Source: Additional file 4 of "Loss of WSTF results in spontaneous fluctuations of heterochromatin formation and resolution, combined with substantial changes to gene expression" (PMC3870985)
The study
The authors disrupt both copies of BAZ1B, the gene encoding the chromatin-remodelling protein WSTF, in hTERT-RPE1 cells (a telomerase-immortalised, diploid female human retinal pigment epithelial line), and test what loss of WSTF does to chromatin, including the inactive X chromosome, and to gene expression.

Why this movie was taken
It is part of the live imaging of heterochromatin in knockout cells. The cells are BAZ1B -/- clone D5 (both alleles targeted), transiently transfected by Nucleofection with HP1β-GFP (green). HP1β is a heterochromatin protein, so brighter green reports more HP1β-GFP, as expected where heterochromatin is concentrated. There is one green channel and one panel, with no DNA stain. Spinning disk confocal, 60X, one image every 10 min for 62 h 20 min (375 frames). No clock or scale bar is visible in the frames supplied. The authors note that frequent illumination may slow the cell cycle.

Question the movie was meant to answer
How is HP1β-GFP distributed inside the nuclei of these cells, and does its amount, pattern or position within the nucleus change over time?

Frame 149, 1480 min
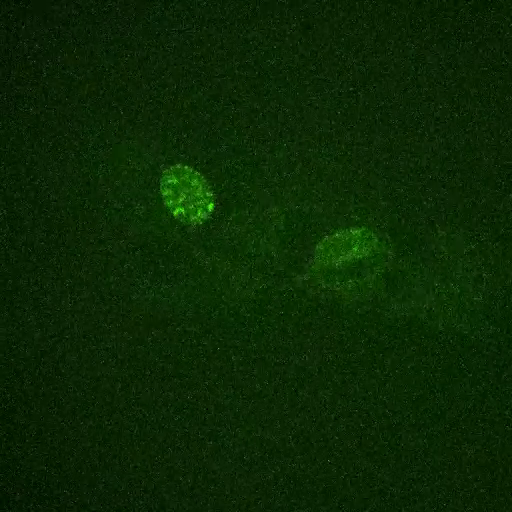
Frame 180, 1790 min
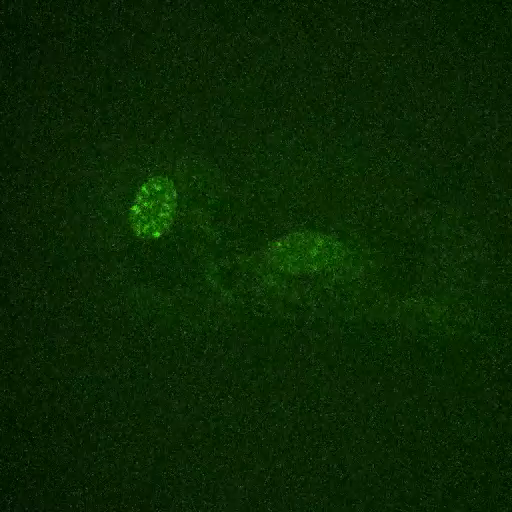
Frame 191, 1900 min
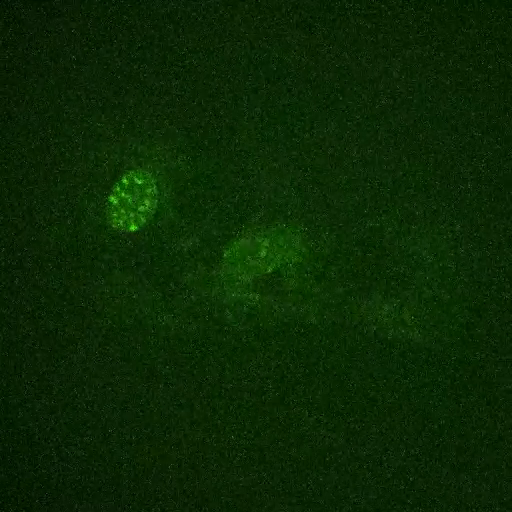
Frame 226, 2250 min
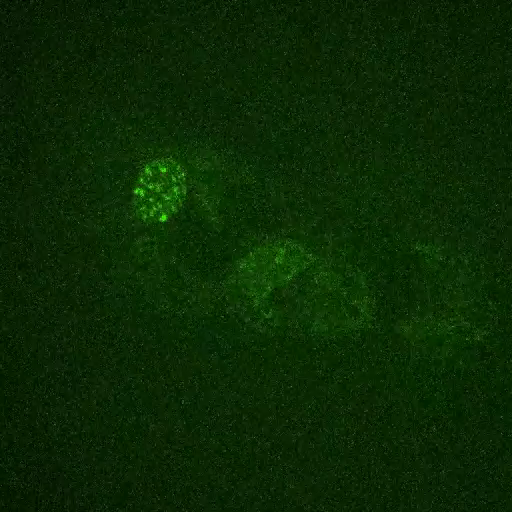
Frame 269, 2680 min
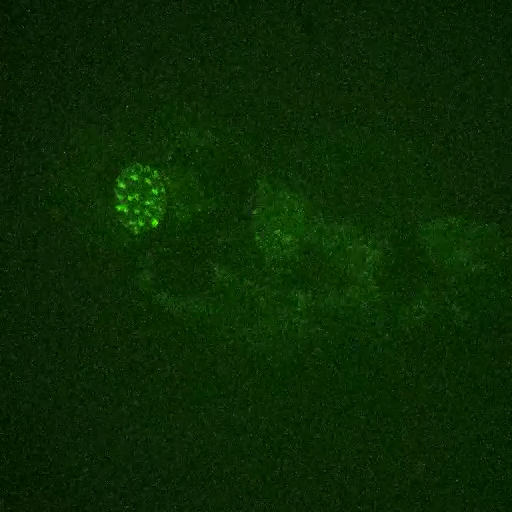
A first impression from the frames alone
HP1β-GFP shifts from the diffuse pool into foci over about 40 h in one knockout cell but not the other. Seen: the left nucleus starts with about six strong foci over a bright nucleoplasm and ends with about twenty over a nucleoplasm about 40% dimmer. In the right nucleus, diffuse pool and foci fade roughly together, so contrast stays similar. Both cells had the same illumination, so simple bleaching does not explain the divergence. From known fast HP1 exchange, a lasting change in partition suggests more or stronger binding sites, or a flatter nucleus with less out-of-focus background. Inference: a slow rise in H3K9me3-type heterochromatin, perhaps related to heterochromatin blocks reported in BAZ1B-null cells, but here lasting instead of resolving.

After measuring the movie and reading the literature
Heterochromatin spots sharpen in one nucleus over days
In one of eight filmed nuclei lacking the chromatin protein WSTF, spots of a heterochromatin marker, most already in place by mid-movie, roughly doubled in strength against a dim background; the source paper briefly notes this, and the cause (more binding, copied DNA or a flatter nucleus) is untested.

What cannot be tested comes first. There is no z-stack, DNA stain, H3K9me3 label, FRAP or wild-type movie, so the cause of this change, and any link to WSTF, is open.

What is seen is clear, in one nucleus of eight measured. In the left nucleus the ratio of focus excess to nucleoplasm rises from 0.74 to 2.70, and the share of signal in foci from 0.16 to 0.41. Clipping, repeated frames and edge blur do not explain it.

There are two phases. Up to about frame 240 the nucleoplasm more than halves while foci hold their excess, and the nucleus spreads. Frames 121-178 resemble the frame 211-229 pattern at equal amplitude, slightly blurred, plus a uniform offset, as thinning and dilution would give. A block cell in Additional file 3 does the same before dividing.

Afterwards, foci gain while the nucleoplasm barely changes. Following the nucleus through its turns and growth, 18 of 23 late foci match a mid-movie focus, against 29% by chance; 17 of these 18 gain more than 1.25-fold, median 2.05, at unchanged width. Foci already sharp gain most, which speaks against refocusing. But a twofold gain is also what DNA replication would give, five late foci are unmatched, and phase 2 is not a pure scaling of one pattern. Whether the foci existed from frame 1 is not proved: map correlation is 0.38 and the single-focus test was weak. 'Six to twenty foci' is therefore partly contrast.

The neighbour is a weaker control than claimed: its ratio rises from 0.71 to about 0.95, then levels. The non-block nucleus of Additional file 3 also drifts up, 0.52 to 0.76. A mild common optical or fading effect is likely, but far smaller than the left cell's change. Level alone did not move the ratio in the daughter nucleus of Additional file 3. In Additional file 2, two nuclei lose contrast and one is flat. The behaviour is not general.

The paper's legend already says this cell 'develops intense blocks' that stay put, and its text says blocks form and resolve. Figure 4 shows that blocks carry HP1 and H3K9me3; Figure 6 finds them in G1, S and G2. Beyond that, only the measurements are new. Flies show HP1 clustering on cell-cycle exit, so stalling is a possible cause, untested here.

The finding is real, mostly already reported in words, and its proposed mechanism is only partly supported. Z-stacks with a DNA label in many knockout and wild-type cells would separate binding, replication and flattening.

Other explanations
1) DNA replication of the blocks. For: median gain 2.05, integrated 1.73, nucleus grows. Against: the brightest eight gain unevenly, 1.35-2.42; no mitosis follows. About 25%; untestable without DNA label. 2) Flattening bringing foci into plane and cutting haze. For: area x1.65, phase 1 blur fit, 5 unmatched late foci, S3 block cell alike. Against: only about 17% area growth in phase 2, sharp foci gain most, sigma unchanged. Contributor; sole cause about 20%. 3) Falling HP1 leaving saturated sites filled. For: phase 1 shape. Against: phase 2 foci gain without falling nucleoplasm. About 5%. 4) Bleaching, focus drift, clipping, display. Against; for: slight ratio drift in fading neighbours. About 5%. Arrest or senescence-like change would be an upstream cause, untested.

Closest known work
Nearest: PMC3870985 (opened, source): the same cell; reports intense blocks developing in place. Left as new: only the numbers (diffuse-pool loss, enlargement, two phases, per-focus gain, neighbour comparison). PMC5681785 (opened, passages): fly wing, HP1 and heterochromatin marks cluster on cell-cycle exit; fixed tissue, not WSTF. PMC7163299 (opened, passages): mouse chromocentre size and compaction independent of HP1, so HP1 gain need not mean compaction; no such time course in the passages. PMC3068931 (opened, passages): FRAP, HP1β recovers more slowly when gathered in foci; short time scale. PMC6362808 (abstract only): senescence-associated foci form in oncogene-induced senescence. PMC7932698 (abstract only): HP1 domains are stable in position though HP1 exchanges fast.

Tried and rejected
Bleaching alone, gross defocus, clipping, repeated frames. Claim that all foci were present from frame 1: not proved. Claim that the neighbour keeps constant contrast: its ratio rises about 1.3-fold. A check edge measure failed, replaced in a check. Registration timed out, redone on every second frame. Right-nucleus track lost after about frame 70, older masks used. Merged S2 tracks replaced by watershed tracks. Blurred-map fits for frames 1-80 have R2 0.26-0.53 and prove little.

